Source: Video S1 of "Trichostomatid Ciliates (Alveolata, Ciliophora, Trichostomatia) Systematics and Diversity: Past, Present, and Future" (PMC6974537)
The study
A perspective article, not an experiment. The authors review the classification of trichostomatid ciliates, symbionts of the gut of herbivorous mammals, using published morphology, silver staining, ultrastructure and 18S rRNA gene trees.

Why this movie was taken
It illustrates the organisms under discussion. It shows trichostomatid ciliates from the rumen of domestic cattle under live observation. It appears to be a single transmitted-light view of a mixed sample; no stain, marker or treatment is stated. The species are not named, and no structures are labelled. For orientation, the paper says that Entodiniomorphida have cilia restricted to tufts or bands, while Vestibuliferida are covered by cilia and have a densely ciliated vestibulum. Microscope, magnification, scale, frame interval and real duration are not given, and no clock or scale bar is visible in the first and last frames. Illumination differs between those two frames; the reason is not stated.

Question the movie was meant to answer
What do living ciliates from the cattle rumen look like, and what can be seen of their shapes, sizes, surfaces, contents and movement?

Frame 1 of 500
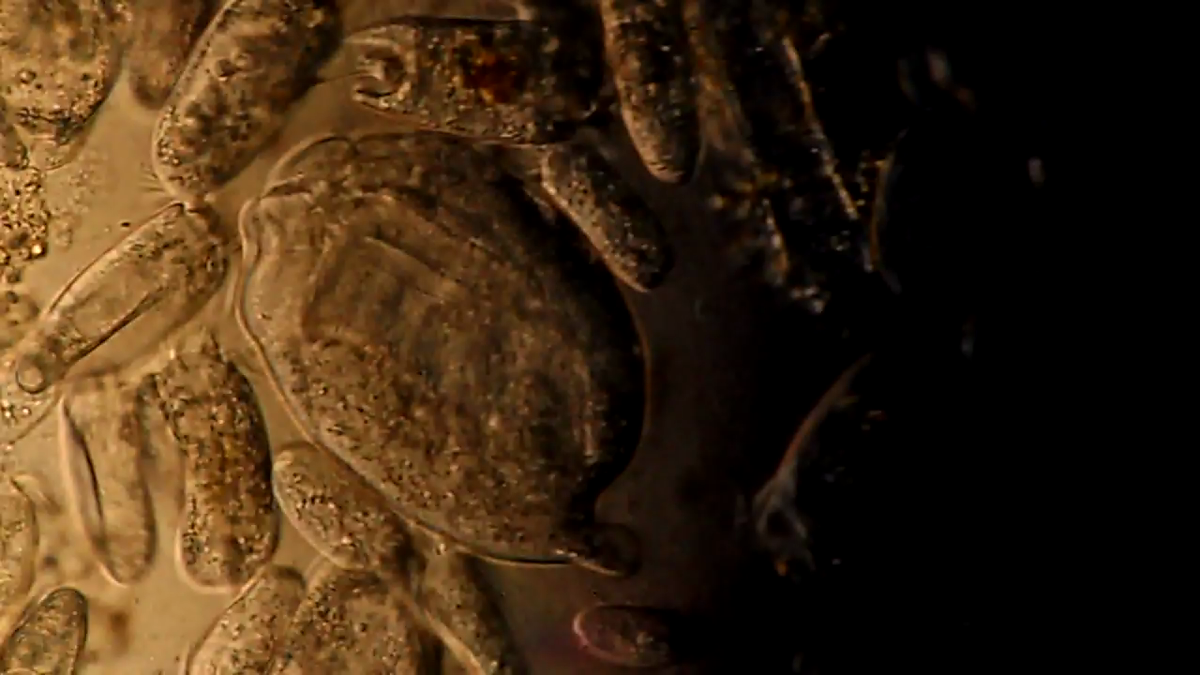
The system is a mixed community of symbiotic ciliates from the cattle rumen, single cells that live without oxygen on the host's swallowed feed and on rumen microbes. From other work, these ciliates swim and gather food with cilia, digest it in an endoplasmic sac or food vacuoles, ferment sugars largely to acids and gases, and store the surplus as amylopectin. Entodiniomorphids keep cilia in retractable tufts or bands on a firm pellicle, and many carry carbohydrate-rich skeletal plates. The movie is observational, showing how living cells differ in form, contents and movement.

Here the cells are crowded, and one broad ciliate dwarfs its elongate neighbours, so several body plans, probably several species, share the fluid. The giant's smooth, sharp outline, lipped at one end and lobed at the other, suggests a stiff pellicle; its pale internal bands could be skeletal plates, macronucleus or folds. Coarse refractile grains pack many smaller cells, consistent with ingested food or reserve granules, which unstained contrast cannot separate. One granular cell bears short projections at its end, possibly an extended ciliary tuft. The outlines look intact, but a single frame cannot show beating or swimming, and darkness hides cells on the unlit side.

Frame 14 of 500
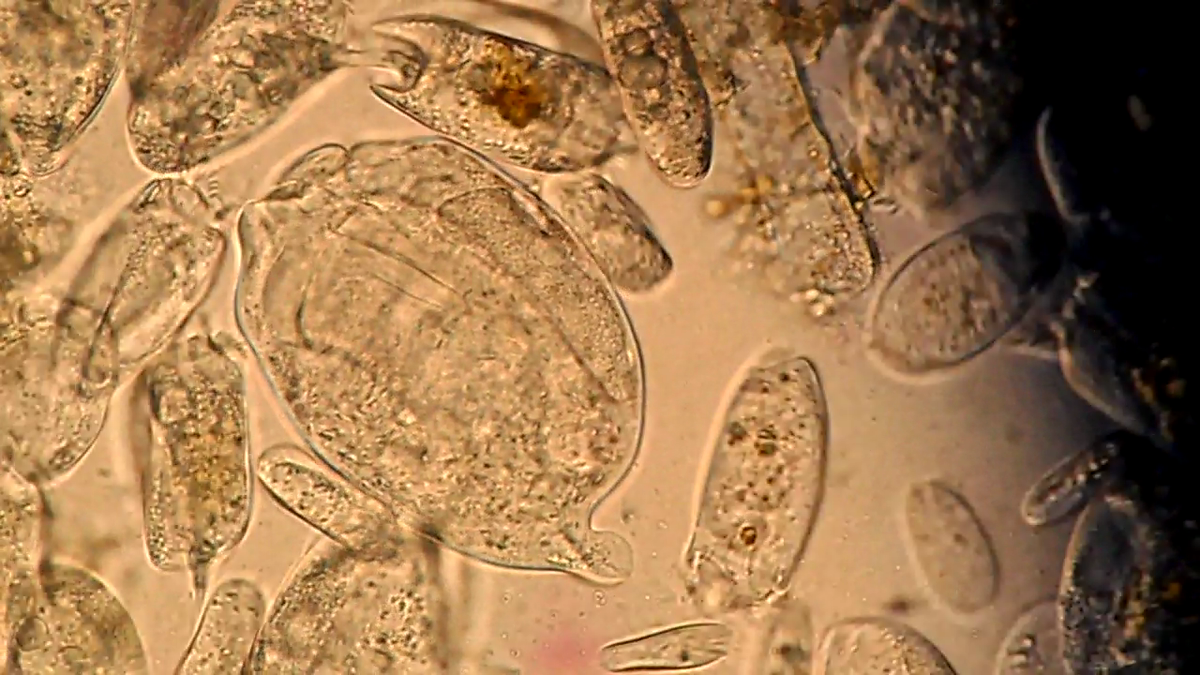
The smaller ciliates are swimming and turning independently around a giant that stays almost in place. One ovoid cell passes the elongate ciliate beside the giant within a few frames, while that ciliate only edges toward the giant and tilts. Because the giant and the plant-like debris hold still, shared fluid drift explains this poorly; cilia probably drive it, though individual beats are not resolved. Much of the apparent new crowding is better illumination.

Inside the slow elongate ciliate, a dark inclusion moves from near the frayed, probably ciliated end toward two others deeper in the cell. It could be swallowed food carried inward by endoplasmic streaming, or displaced as the oral region draws in; no particle is seen entering.

The giant keeps its lips, lobe and long internal bands, supporting a firm cortex and lasting structures. A granular neighbour now shows a tapering tail spine, and another holds a brown mass, possibly plant material.

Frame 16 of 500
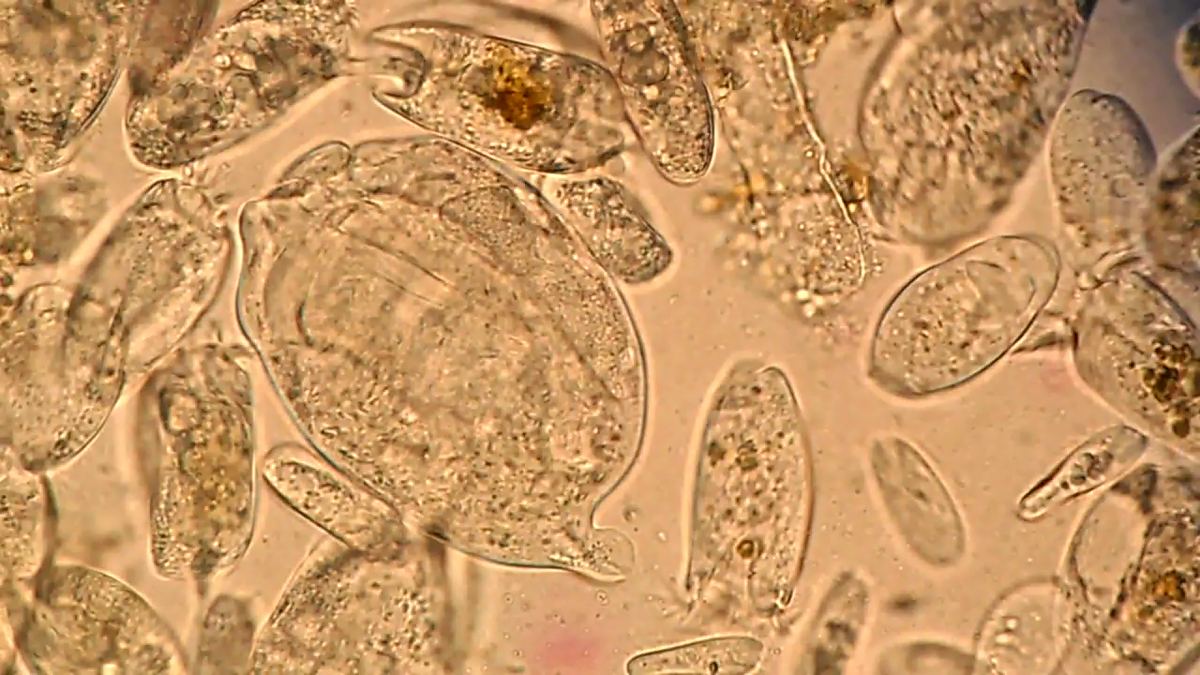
The small ciliates keep moving independently between nearly stationary larger cells. A slender ovoid swims or glides toward the elongate ciliate while a narrow cell below the giant moves the opposite way, which again favours self-propulsion over a common current. The elongate ciliate stays put but swings upright, and its paired dark inclusions spread toward one side, as they might if the cell rolls about its long axis. The lone inclusion does not continue inward, so this interval gives no further support to streaming of swallowed food.

Retreating shadow, not immigration, exposes most of the cells on the formerly dark side. One holds clustered brown inclusions, probably plant feed, and bears two separate tufts beside a smooth ovoid. Their shapes change slightly, consistent with ciliary movement, and tufts on an otherwise bare surface fit an entodiniomorphid. The ovoid now reveals a clear end with a curved internal boundary, which could be a vestibulum, a nucleus or the edge of the endoplasm.

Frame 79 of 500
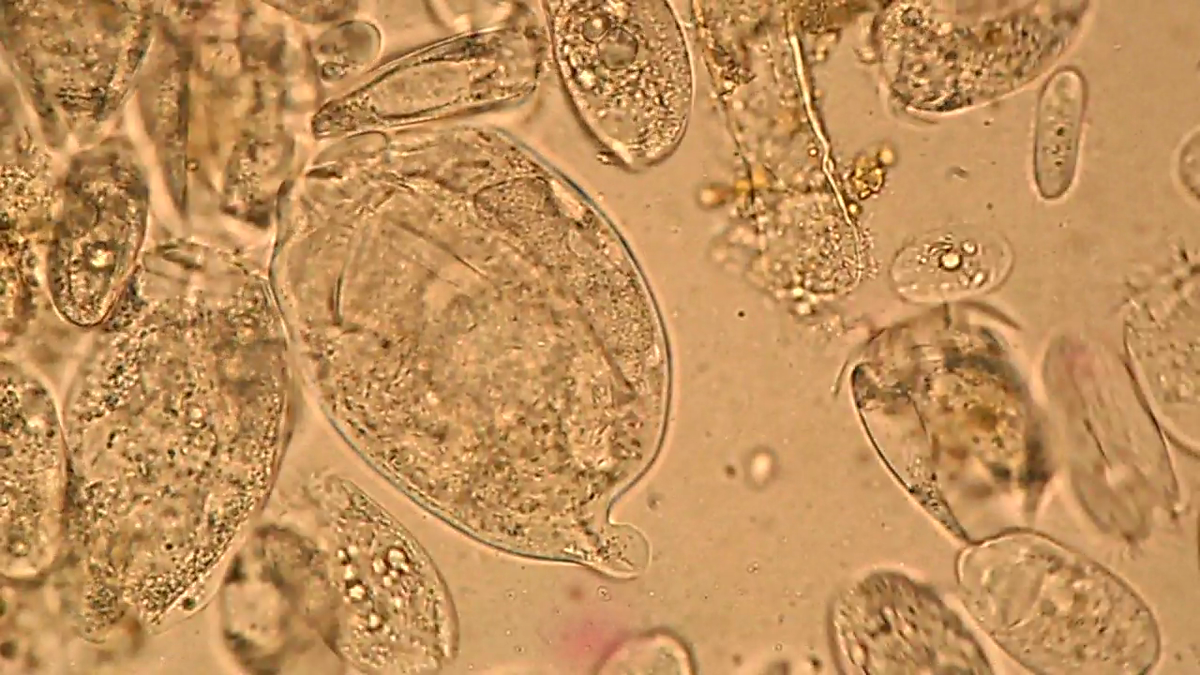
Self-propelled ciliates are changing neighbours, leaving the fluid beyond the giant more open. The cell with the brown mass swims along the giant's edge, past the debris and out of view, a long caudal spine trailing behind it, so its oral end leads. Its inclusion stays compact throughout, so the cell is carrying a lasting load, probably plant feed, with no visible breakdown.

The tufted ciliate is the clearest evidence of ciliary activity. Its tufts go from narrow cones to a broad blur to splayed strands while its body hardly moves, then it swings away and leaves view. A second brown-filled ciliate, at first only part-visible below it, moves inward and turns, showing curved ciliary bands at one end and a clear area along one side. It too reads as an entodiniomorphid.

A large granular ciliate swings upright along the giant's opposite flank. Its grains smear into streaks while it turns and become dots again as it slows, so streaks on a moving cell need not be ciliary rows. The giant shifts slightly toward the debris, suggesting it was pushed rather than swam. Its lips, lobe and internal bands persist, as a firm cortex would allow.

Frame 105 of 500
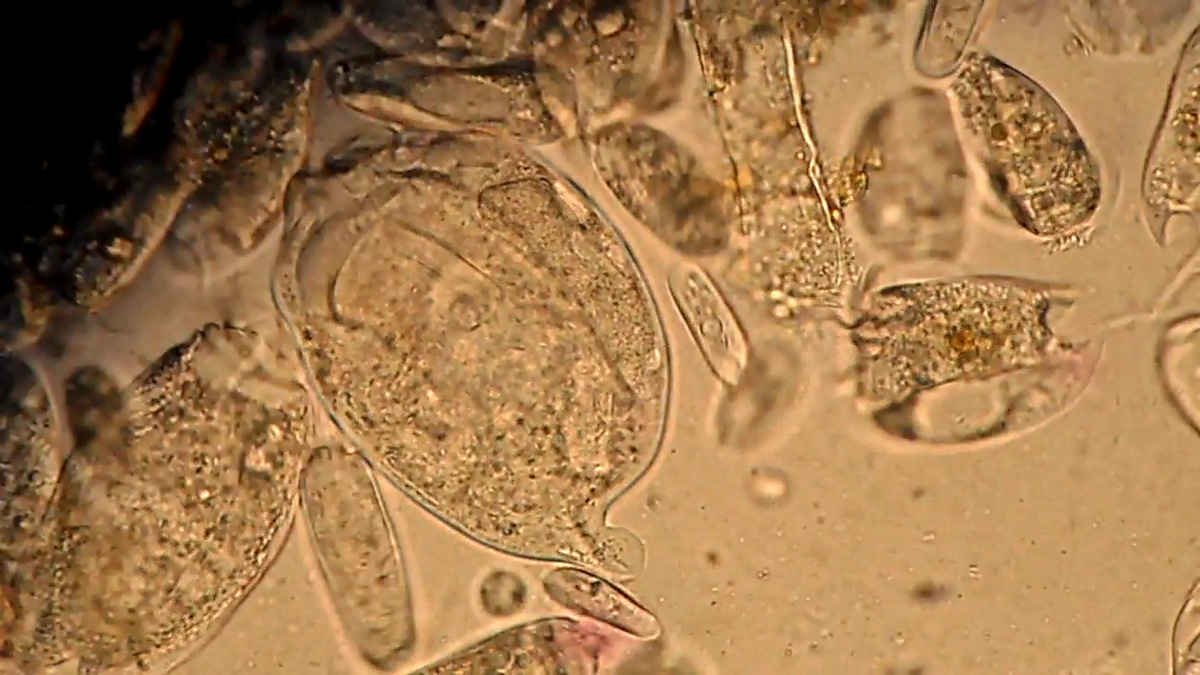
The brown-filled entodiniomorphid pivots almost in place until it lies crosswise, probably turning about its long axis too. This brings a fringed, ciliated end against the debris and exposes a notched opposite end with short points and one long, thin tail spine. The spine keeps its form as the body swings, so it is a stiff caudal extension, with the oral cilia at the other end. The brown mass stays compact while the clear oval area beside it narrows and then widens again. That area could be a vacuole or a skeletal plate; it was in view before the turn, so rolling explains the change without any filling.

The large granular ciliate first holds its place, then draws its clear, lipped end away from the cells above and tilts, opening a fluid gap. Its lip and internal bars keep changing shape, suggesting oral ciliature at work or partly retracting, though focus contributes. No food is seen entering.

The giant barely follows, so the two are probably only pressed together. The late darkness is lighting, not cell loss.

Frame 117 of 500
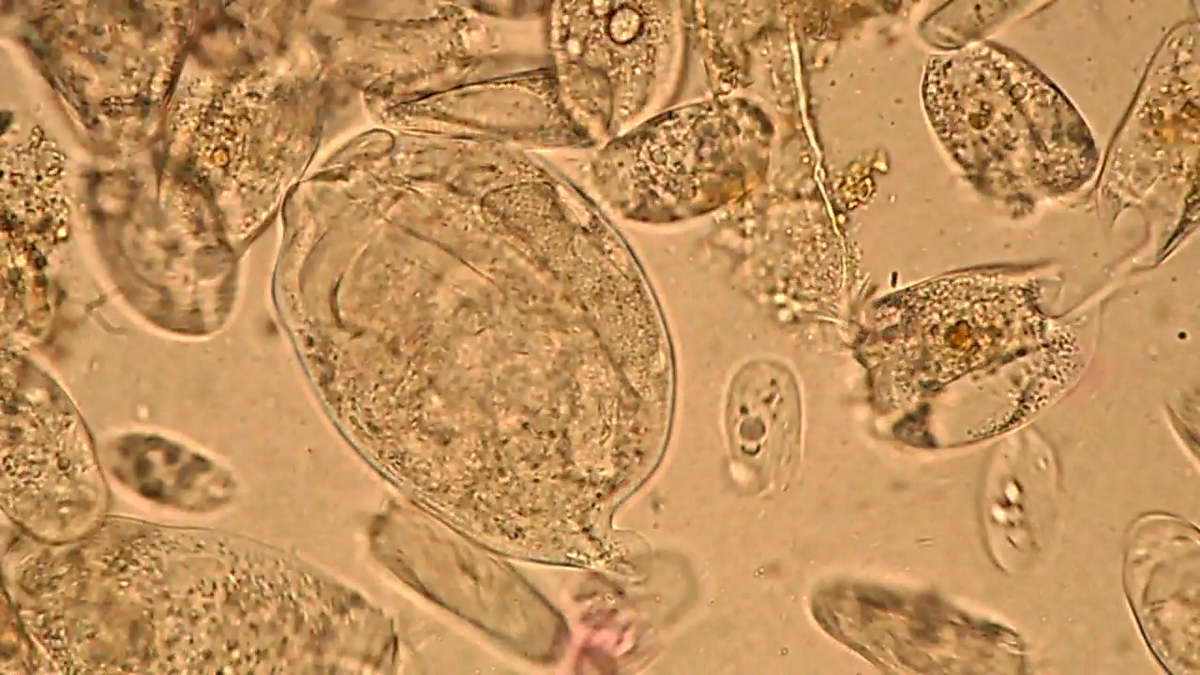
Several ciliates now swim freely through the open fluid, led by their ciliated ends. A long cell emerges from below the giant's lobed end and crosses the gap within a few frames, its ragged, fringed end in front, while an oval cell slips past the entodiniomorphid's spined end. Both look finely striped while moving fast, as a whole-body ciliate might, but the long cell's stripes break up into blotches from one frame to the next. Smeared internal grains explain this better than fixed ciliary rows, and no beating is resolved.

A small ovoid with round inclusions runs down the giant's flank to its lobe and lingers there out of focus; another swims up toward the entodiniomorphid, so no common current carries them.

The entodiniomorphid stays anchored or confined beside the debris, its tail spine pointing into the fluid. Its clear area widens behind a sharp oblique edge while the brown mass stays compact, more like rolling than filling.

The large granular ciliate swings fully away, its lip no longer distinct, and the giant keeps its place, supporting simple contact between them.

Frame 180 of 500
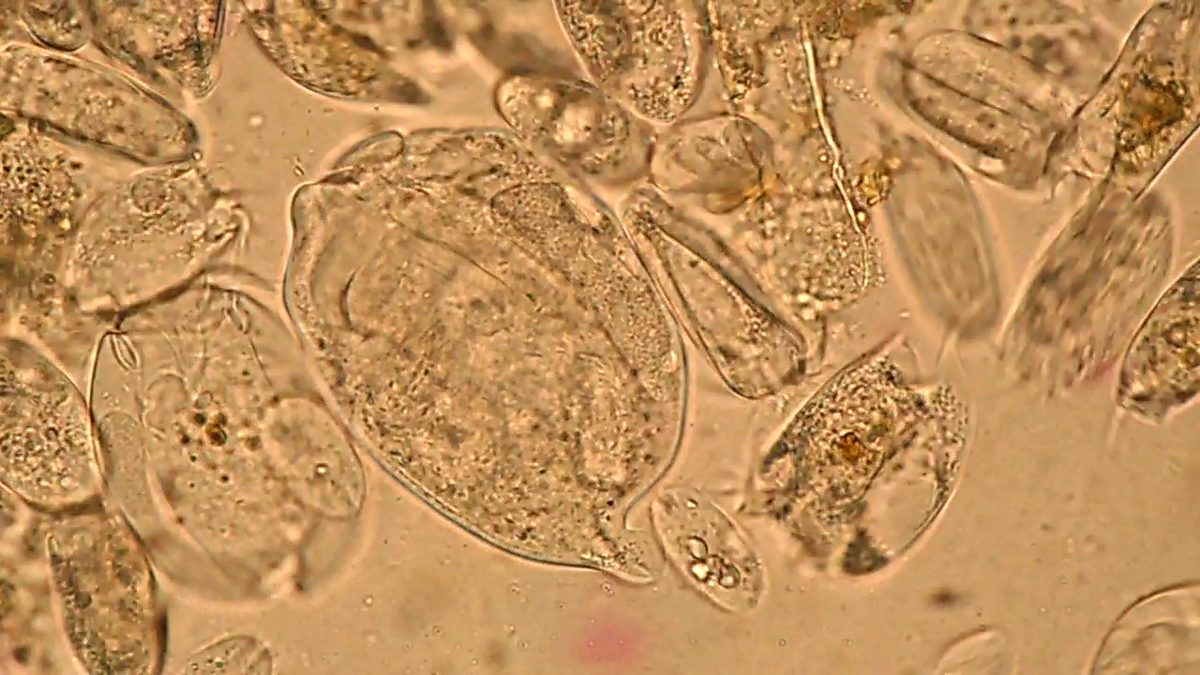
A large, pale ciliate swims up from below, oral end first, and turns against the giant's flank. Splayed cilia project from two separate points at that end as it arrives, each above a small bundle of stout strands inside the body outline. These are probably the two ciliary zones of an ophryoscolecid entodiniomorphid, as described for related *Epidinium* (PMC10744686). Later, pressed against a neighbour, fewer strands project, so the zones may be partly drawn in. A small pale ovoid meets that end but slides down the cell's flank with its outline intact; the oval now within the large cell's outline is most likely this ovoid, overlapping rather than swallowed.

The brown-filled entodiniomorphid breaks away from the debris, shifts toward the giant's lobed end, then swings onto a diagonal, so it was only loosely confined there. Its clear area largely disappears and returns as it turns while the brown mass stays compact, which favours rolling around a lasting structure. A neighbour with similar contents shows long tail spines that keep their shape as it moves.

Several passing cells look striped, but one loses its stripes as it slows, and its cilia form a fringe at one end only. A slender ciliate slides around the giant's shoulder and then stays lodged beside the debris, so crowding can halt swimmers.

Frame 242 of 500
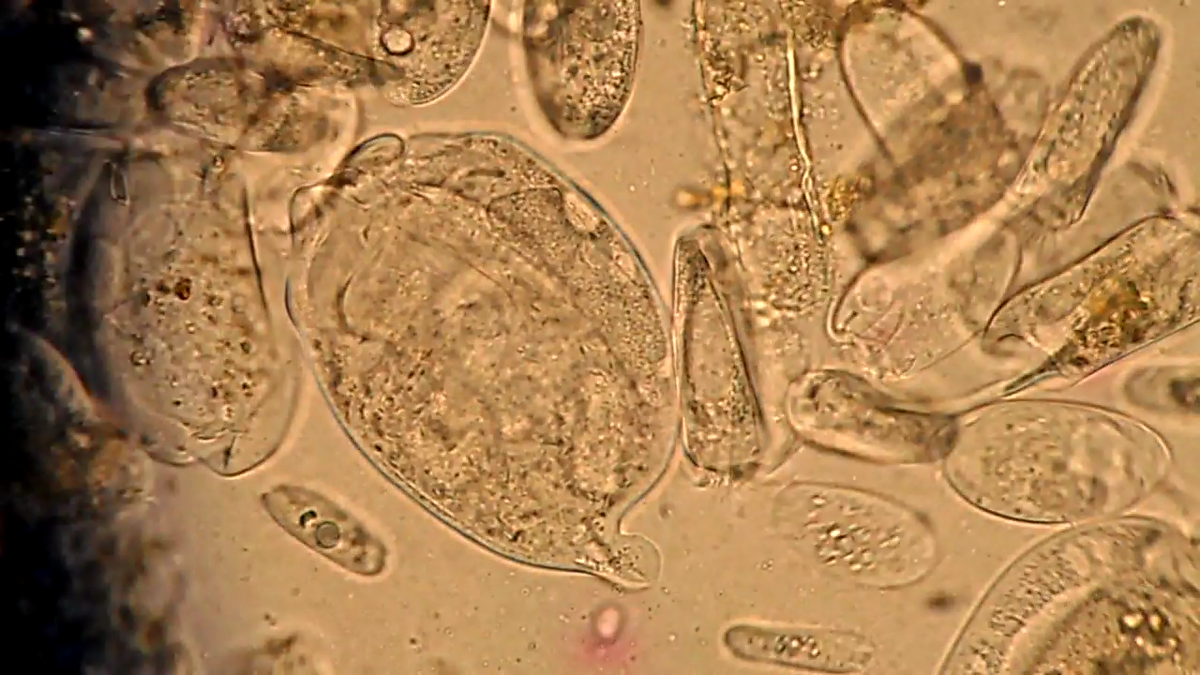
The entodiniomorphid leaves on its own power: it holds upright beside the giant's lobe, tilts beneath it, then swims out of view oral end first, its long tail spine trailing toward the lobe. Its brown mass remains compact and its clear area again shifts as it turns, fitting a rolling cell.

The small ovoid that overlapped the pale ciliate slides clear of its flank and swims on intact, so it was neither an organelle nor prey. The pale ciliate then holds its place beside the giant and comes upright, revealing its layers. A smooth, clear outer zone surrounds a granular sac, probably ectoplasm around endoplasm, with a long, finely granular body, probably the macronucleus, along one side. A rounded oval stands at the head of that body, either its end or a contractile vacuole. The hind end is notched between lobes, opposite the paired oral bundles. The brown inclusions rearrange but stay inside the sac, as food would.

The slender ciliate swings upright but stays wedged against the debris, its lower end finely fringed, probably by cilia. The tail-spined cell settles among crowded neighbours, its spine still straight.

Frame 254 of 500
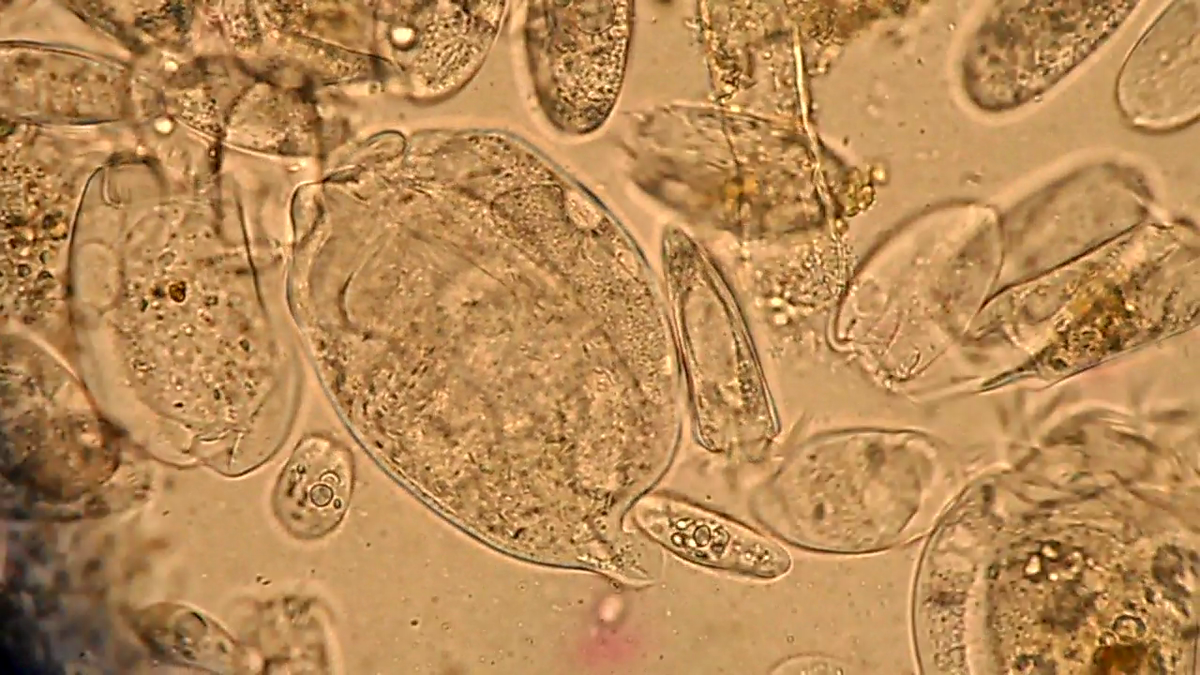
Swimming ciliates thread through the crowd, and one shows how strongly rolling changes a profile. It lies curved and narrow between the wedged slender ciliate and an oval neighbour, opens into a broad, grainy face within two frames, turns narrow again, then swims down and out past the giant's lobe with a fringed end in front. A flattened, slightly curved cell rolling from edge to face would do this without bending. Its lengthwise lines appear only as it rolls and speeds up, and its cilia form a fringe at one end, so it is more likely an entodiniomorphid than a cell ciliated all over. Another streaked cell crosses to the plant debris and overlaps it, probably at a different depth. An ovoid packed with round inclusions swims to the giant's lobe and stays there, while the oval neighbour follows into the vacated fluid.

The large ciliate at the far side turns or shifts inward and now presents flaring tufts above a brown, food-like mass, fitting an entodiniomorphid's oral ciliature. Rotation and tuft extension cannot be separated.

The pale ciliate holds still as the shadow withdraws. The clear oval in its outer zone keeps its size, so if it is a contractile vacuole, no filling or emptying is seen. Its inclusions keep their arrangement, so their earlier rearrangement probably reflected the cell turning rather than active streaming.

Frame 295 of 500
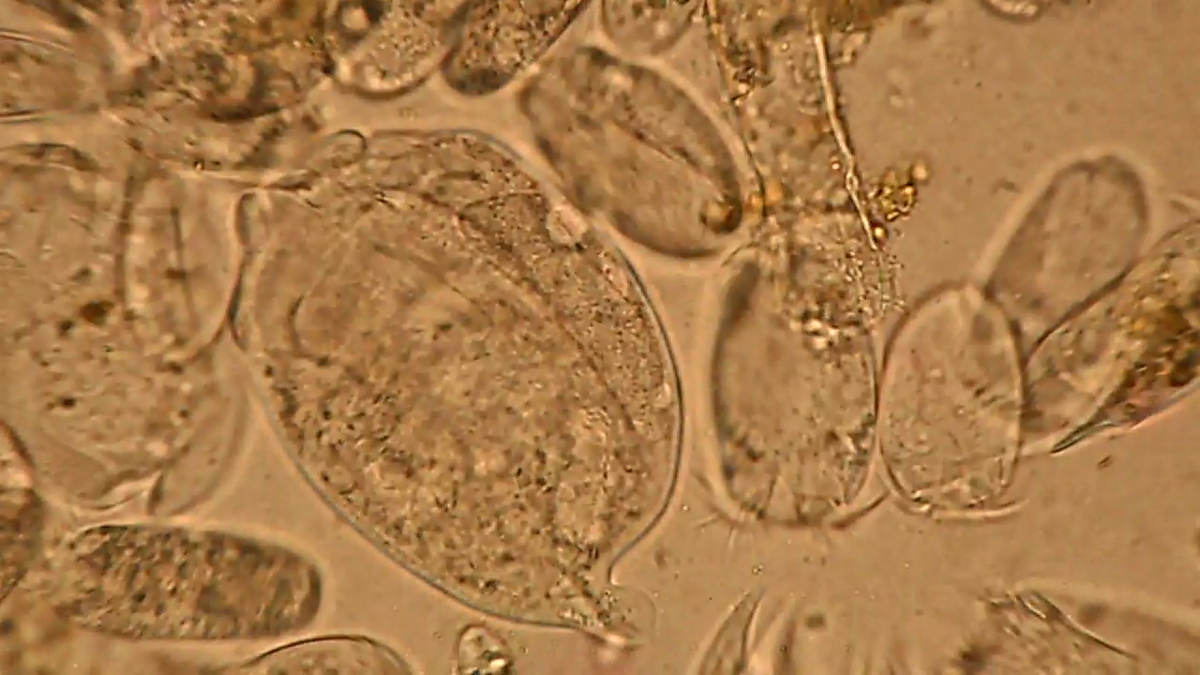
The large brown-filled ciliate turns and shows both its ends. Long, curved oral cilia at one end change posture from frame to frame, then the body swings round to present the opposite end, armed with a row of four or five stout, curved points. These points keep their shape and spacing as the cell moves and sinks out of view, so they are stiff caudal spines, not cilia. From other work, such spines vary in number within and between ophryoscolecid species (PMC10744686), and here they separate this cell from its single-spined neighbours.

The wedged slender ciliate repeatedly broadens, narrows and broadens again without obviously shortening, its fringed end still downward. It is therefore probably a flattened cell rolling from edge to face, and it has shifted under the debris.

Two small ovoids with refractile inclusions cross the pale ciliate's granular sac, one of them swimming up from the fluid. Their outlines stay intact and the cell's notched end does not open, so they passed above or below rather than being eaten. Another ovoid then slides in from the giant's lips and overlaps the same cell. The ciliate on the debris leaves and settles against the giant's shoulder.

The giant and its neighbours all grow about 14% together at the end, which is changed magnification, not swelling.

